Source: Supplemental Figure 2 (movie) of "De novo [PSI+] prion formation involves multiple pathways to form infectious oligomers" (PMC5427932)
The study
The authors overexpress the prion domain of Sup35 fused to GFP in budding yeast (Saccharomyces cerevisiae) that lack the [PSI+] prion but carry another prion, [PIN+]. They follow by 3D time-lapse imaging how the fusion protein behaves in living cells while [PSI+] is being induced.

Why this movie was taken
It is one of several example recordings of induced cells. Strain 74-D694 [psi-][PIN+] carries Sup35PrD-GFP under the copper-inducible CUP1 promoter. Cells were induced for about 18 h, placed in fresh medium on a concanavalin A-coated slide, and chosen for filming while their fluorescence was diffuse. Green is Sup35PrD-GFP. Single panel, no clock or scale bar seen in the frames supplied. The methods give about ten z-layers, 0.5-1 µm apart, every 30 s or 1 min for up to 12 h, with 3D deconvolution; the interval between frames of this file and whether it is a projection are not stated.

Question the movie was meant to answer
Does the distribution of Sup35PrD-GFP within a cell change over time and, if so, when, where and in what form?

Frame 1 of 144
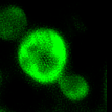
These budding yeast cells are loaded with Sup35PrD-GFP, the glutamine- and asparagine-rich prion domain of the translation terminator Sup35. In a [psi-] cell this domain normally stays soluble. Overexpressing it makes a chance conversion to amyloid more likely, and [PIN+], known from other work to be the prion form of Rnq1, is thought to help by cross-seeding. Once a seed exists, it can recruit soluble molecules, and the chaperone Hsp104 can cut the resulting fibres into transmissible pieces. The movie asks whether the fusion leaves its soluble pool, and where.

At the start, the large central cell holds abundant fusion protein spread through its cytoplasm, with no discrete dot, ring or fibre. A dimmer interior is probably the vacuole, which excludes the protein and presses the cytoplasm into a peripheral band. The band is strongest along one flank, where the signal is saturated; this is probably thicker cytoplasm beside the vacuole, but an early local accumulation cannot be excluded. The smaller adjoining cell and another neighbour are diffuse and much dimmer, so expression probably differs between cells. If the small cell is a bud, its dimness suggests limited exchange with the mother, since soluble protein should even out through an open neck, although its thinner volume also lowers the signal.

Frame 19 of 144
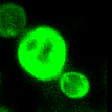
The large cell still holds Sup35PrD-GFP as a dispersed pool, and that pool is probably still growing. Brightness flickers together in all the cells, so a rise from one frame to the next says little. Averaged over the interval, however, the dim neighbour returns to its starting level while the large and small cells both end brighter, the small one by about a third. Continued synthesis and GFP maturation probably drive this. The strong flank patch loses its distinctness within a few frames, which favours mobile or shifting cytoplasm over a fixed early aggregate. About half of the large cell is saturated in the brighter frames, which could hide a small focus and understates its gain.

The protein-poor interior changes shape and ends as two separate pockets, probably vacuole lobes remodelling or moving through the imaged plane; one could be the nucleus.

The small cell's gain, together with a signal that now looks stronger along its periphery, could come from its own synthesis or from protein entering through an open neck, so limited exchange is no longer a safe inference. The peripheral signal may be cytoplasm around a vacuole; an assembly there would have to persist to be convincing. The dim neighbour develops a weak brighter patch at one edge, too diffuse to call a focus.

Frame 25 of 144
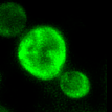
The large cell's Sup35PrD-GFP remains a dispersed cytoplasmic pool, with no sign that soluble protein is leaving it. The cytoplasm stays near saturation until the last step, when it dims and a brighter peripheral band and mottled interior emerge. The small cell and the dim neighbour dim by nearly the same fraction at that step, about a tenth to a sixth, and the large cell keeps the same brightness relative to the small one. An illumination, focus or processing change therefore explains the drop better than recruitment, which would lower one cell's pool alone. With saturation relieved, the peripheral patches are seen to be broad and to have no sharp edge, so they are not convincing as aggregates.

The protein-poor compartments keep changing outline and widen, probably as vacuole lobes remodel or move through focus, pushing cytoplasm into the strands between them.

The small cell's nearly complete rim reduces to a crescent on the side away from the large cell, which favours cytoplasm displaced by a vacuole over a stable cortical ring.

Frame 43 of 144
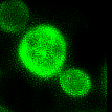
The large cell probably shows its first discrete Sup35PrD-GFP focus at the very end of this interval. For most of it the protein stays a dispersed pool: brightness and grain fluctuate in all the cells together, and the large cell keeps the same brightness relative to the small one, so nothing points to depletion. Then a small bump appears on the inner face of the bright flank arc, and in the next frame a separate compact spot lies just inside the arc, with a less distinct one nearer the cell centre after that. This could be one newly formed seed moving inward, although two or three frames are too few to be sure.

The arc itself, along the flank away from the small cell, is broad and lasts through most of the interval, while patches elsewhere come and go. It is probably thick cytoplasm pressed against the cortex by the vacuole, whose lobes keep changing outline. A bright point at the arc's end stands out in one frame only and cannot be told from uneven cytoplasm. Saturation within the arc could have hidden a focus before it moved clear.

The dim neighbour's patch at one edge recurs, looking compact in some frames and broad in others; it stays at the same edge and could be thicker cytoplasm or a faint assembly. The small cell remains diffuse, its rim still variable.

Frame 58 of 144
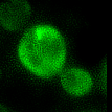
The large cell has gathered Sup35PrD-GFP into a compact, mobile assembly, the first clear departure from a dispersed pool. One small spot can be followed through most of the interval: it moves through the middle of the cell by about a tenth of the cell's diameter per frame, reaches the cytoplasm on the side far from the small cell by about two-thirds of the way through, and stays there. In two or three smoother images that region becomes a broad saturated patch in which the focus cannot be separated from cytoplasm; it ends as a short, dense body. This favours one mobile seed over several foci crossing the plane, though not every frame-to-frame link is secure. In other work newly formed Sup35 foci are mobile for 20-30 minutes before they enlarge and settle near the cell edge (PMC9321047).

The large cell's cytoplasm now begins to dim relative to both the small cell and the dim neighbour, as recruitment into the focus would produce. All the cells also fade, so bleaching or a display change contributes to the absolute drop. The flank arc weakens, favouring displaced cytoplasm over a stable assembly. The small cell remains diffuse; whether the focus is amyloid cannot be told from fluorescence alone.

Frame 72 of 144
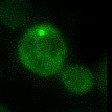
The large cell now holds a lasting Sup35PrD-GFP assembly: one compact focus is present throughout, which favours a single mobile body over several foci crossing the plane. It roams back and forth through the cap of cytoplasm far from the small cell, sometimes touching the cortex and sometimes lying deeper. It therefore does not look anchored to one site, and the vacuole probably helps confine it to this cap. The elongated shape seen earlier does not last; the focus is mostly rounded, though a short rod tumbling in depth could look the same.

The focus stays saturated while the surrounding cytoplasm fades unevenly. The small cell and dim neighbour fade too, so bleaching or display changes contribute. However, the large cell's cytoplasm ends closer in brightness to the small cell's, as recruitment into the focus would produce. Net growth is unclear, because its apparent size rises and falls with overall brightness. The small cell remains diffuse, with no sign of a transmitted seed.

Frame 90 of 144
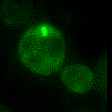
The large cell's Sup35PrD-GFP assembly is probably growing by recruiting soluble protein. The single focus becomes larger over the interval, and it stays larger near the end even when the whole cell is dim. That weakens my earlier concern that its size only follows overall brightness, although saturation and depth still prevent a measure of its mass. It looks elongated twice, with a rounder, broader view between, as expected if a short rod or fibre bundle tumbles; two unresolved bodies could look similar.

The assembly still shifts within the cytoplasmic cap far from the small cell, often close to the cortex but not fixed there. The vacuole or crowding by its own bulk may confine it.

The remaining cytoplasm fades to nearly the small cell's level, consistent with depletion of the soluble pool, with bleaching and display changes still contributing. The small cell has only broad, changing patches, so no seed has visibly reached it.

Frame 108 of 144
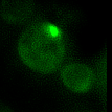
The large cell's Sup35PrD-GFP assembly probably keeps growing, and the soluble pool around it ends level with the small cell's. The focus enlarges although every cell dims, so a brighter display alone cannot explain its size; saturation and blur still hide its true mass. The large cell's cytoplasm loses only slightly more of its signal over this interval than the small cell or the dim neighbour. Most of the fading here is therefore shared, as bleaching or display changes would give, and the further depletion is small compared with the loss relative to the small cell that followed the focus's first appearance.

The assembly stays close to the cortex, but it slides along it toward one side, returns and shifts again, so it is confined rather than fixed. Its rounded and slightly elongated views fit a turning short bundle. The haze around it may be out-of-focus light or unresolved small fibres.

The small cell is by now nearly a fifth wider than at the start while the large cell has not grown, as expected of a bud or a young daughter that is still enlarging. Growth and new synthesis there could also narrow the difference between the two pools. It has only a broad brighter region on its far side, with no compact focus, so there is no visible transmission.

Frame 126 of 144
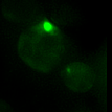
The small cell forms its own Sup35PrD-GFP assembly about four-tenths of the way through this interval. A compact spot appears at its edge away from the large cell while the surrounding cytoplasm stays diffuse, and one spot can then be followed in every frame to the end. It stays near that edge for several frames, crosses the cell while weakening, and shows clearly on the side facing the large cell. One small, mobile seed explains this better than several foci crossing the plane, and it repeats the large cell's early behaviour. Its first sighting on the far side gives no support to direct entry from the large cell, but a seed arriving too small to see remains possible.

The large cell's assembly stays at the cortex and moves about half as far per frame as before. Its apparent size changes little, so growth is probably slow here, as expected when soluble protein runs low, although saturation hides its mass. Dim extensions beside it could be small fibres, or cytoplasm squeezed between vacuole and cortex. The cytoplasm of the large cell, the small cell and the dim neighbour fades by nearly the same fraction, so bleaching or a display change explains most of that loss.

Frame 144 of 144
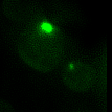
The small cell keeps its Sup35PrD-GFP assembly to the end, and it remains highly mobile. One compact focus is visible in nearly every frame, moving by almost a quarter of the small cell's width each time: from the edge nearer the large cell to the far side, back again, and then along the rim facing the large cell, ending near the boundary between them. In the last eight frames it mostly stands out about twice as strongly from the cytoplasm as before. The change is abrupt, so a shift into better focus may contribute, but growth by recruitment is also likely. No passage between the cells is seen, and independent nucleation and unseen transfer both remain possible.

The large cell's assembly broadens while staying near the cortex and shifting only slightly, although overall brightness does not rise, so it is probably growing again; blur could also widen it. Its low mobility beside the small cell's roaming focus fits a size effect: in other work larger Sup35 foci move less and early movement is independent of actin (PMC9321047). Crowding between vacuole and cortex or late attachment could also hold it.

Both cells' cytoplasm dims slightly relative to the dim neighbour, consistent with further recruitment, though the signals are now faint. The fusion has gone from dispersed to a single cytoplasmic focus in each cell, but fluorescence alone cannot show heritable [PSI+].

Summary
Overexpressed Sup35PrD-GFP begins as a soluble pool, largely excluded from the probable vacuole. A rare seed can then recruit soluble molecules, with [PIN+] thought from other work to promote seeding (PMC4287349).

In the large cell the pool stays dispersed until about frame 40. A small focus emerges at frames 41-43, moves through the middle of the cell, enters the cytoplasm far from the small cell by about frame 53 and stays there. It enlarges, and after about frame 108 it moves roughly half as far per frame and stays at the cortex. The large cell's cytoplasm is about 1.5-1.6 times as bright as the small cell's until the focus appears, then falls to about 1.2 times by frame 72 and to the same level by frame 108. It also loses ground to the dim neighbour, so recruitment is the likely cause. The small cell widens by about a fifth over the movie. Its own focus appears at frame 116 and can be followed, still roaming, to frame 144.

All cells also dim together, so bleaching or display changes explain much of the absolute loss. The frame interval is unknown, so these times cannot be converted to minutes.

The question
Yes, the distribution changes: Sup35PrD-GFP goes from dispersed to one compact cytoplasmic focus in each of the two cells. The movie answers this clearly for form and order. Frames 1 and 25 show the diffuse pool, frames 42-49 the large cell's first mobile focus, frame 72 the focus in the cytoplasm far from the small cell, frame 108 the enlarged focus near the cortex with depleted cytoplasm, frames 116-120 the small cell's first focus, and frame 144 a focus in both cells. No stable ring or long fibre is seen, although the paper's other recordings include long fibres and several foci in one cell, so this is one of several outcomes.

When and where the first seed arose is answered only to the first visible spot, beside the bright flank of the large cell, because early saturation and unseen planes could hide a smaller one. Growth is probable but unmeasured, since the focus is saturated. Amyloid structure and heritable [PSI+] are not tested.

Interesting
1. The large cell's focus loses mobility as it enlarges, while the small cell's new focus keeps moving fast. Other work finds that small foci move more than large ones and that early movement is random and independent of actin (PMC9321047). Drag, crowding beside the vacuole or late attachment to the cortex could explain the slowing. Confidence is good for the slowing and low for the cause. Tracking in 3D with vacuole and cortical markers would help separate these.

2. The brightest cell forms a focus first, the dimmer small cell later, and the dimmest neighbour shows only a weak patch that recurs at one edge. Nucleation may depend on concentration. Confidence is low with three cells, two of them adjoining. Titrating copper and relating each cell's unsaturated starting signal to its onset time would test it.

3. The small cell's focus appears late and is first clear on its far side. It may nucleate independently, but unseen transfer is possible: the small cell is growing, as a bud or young daughter would, and in another recording of the paper a fibre runs between two adjoining cells. Confidence is low. A septin or membrane marker would show whether the neck is open, and photoconverting the large cell's protein would reveal transfer.

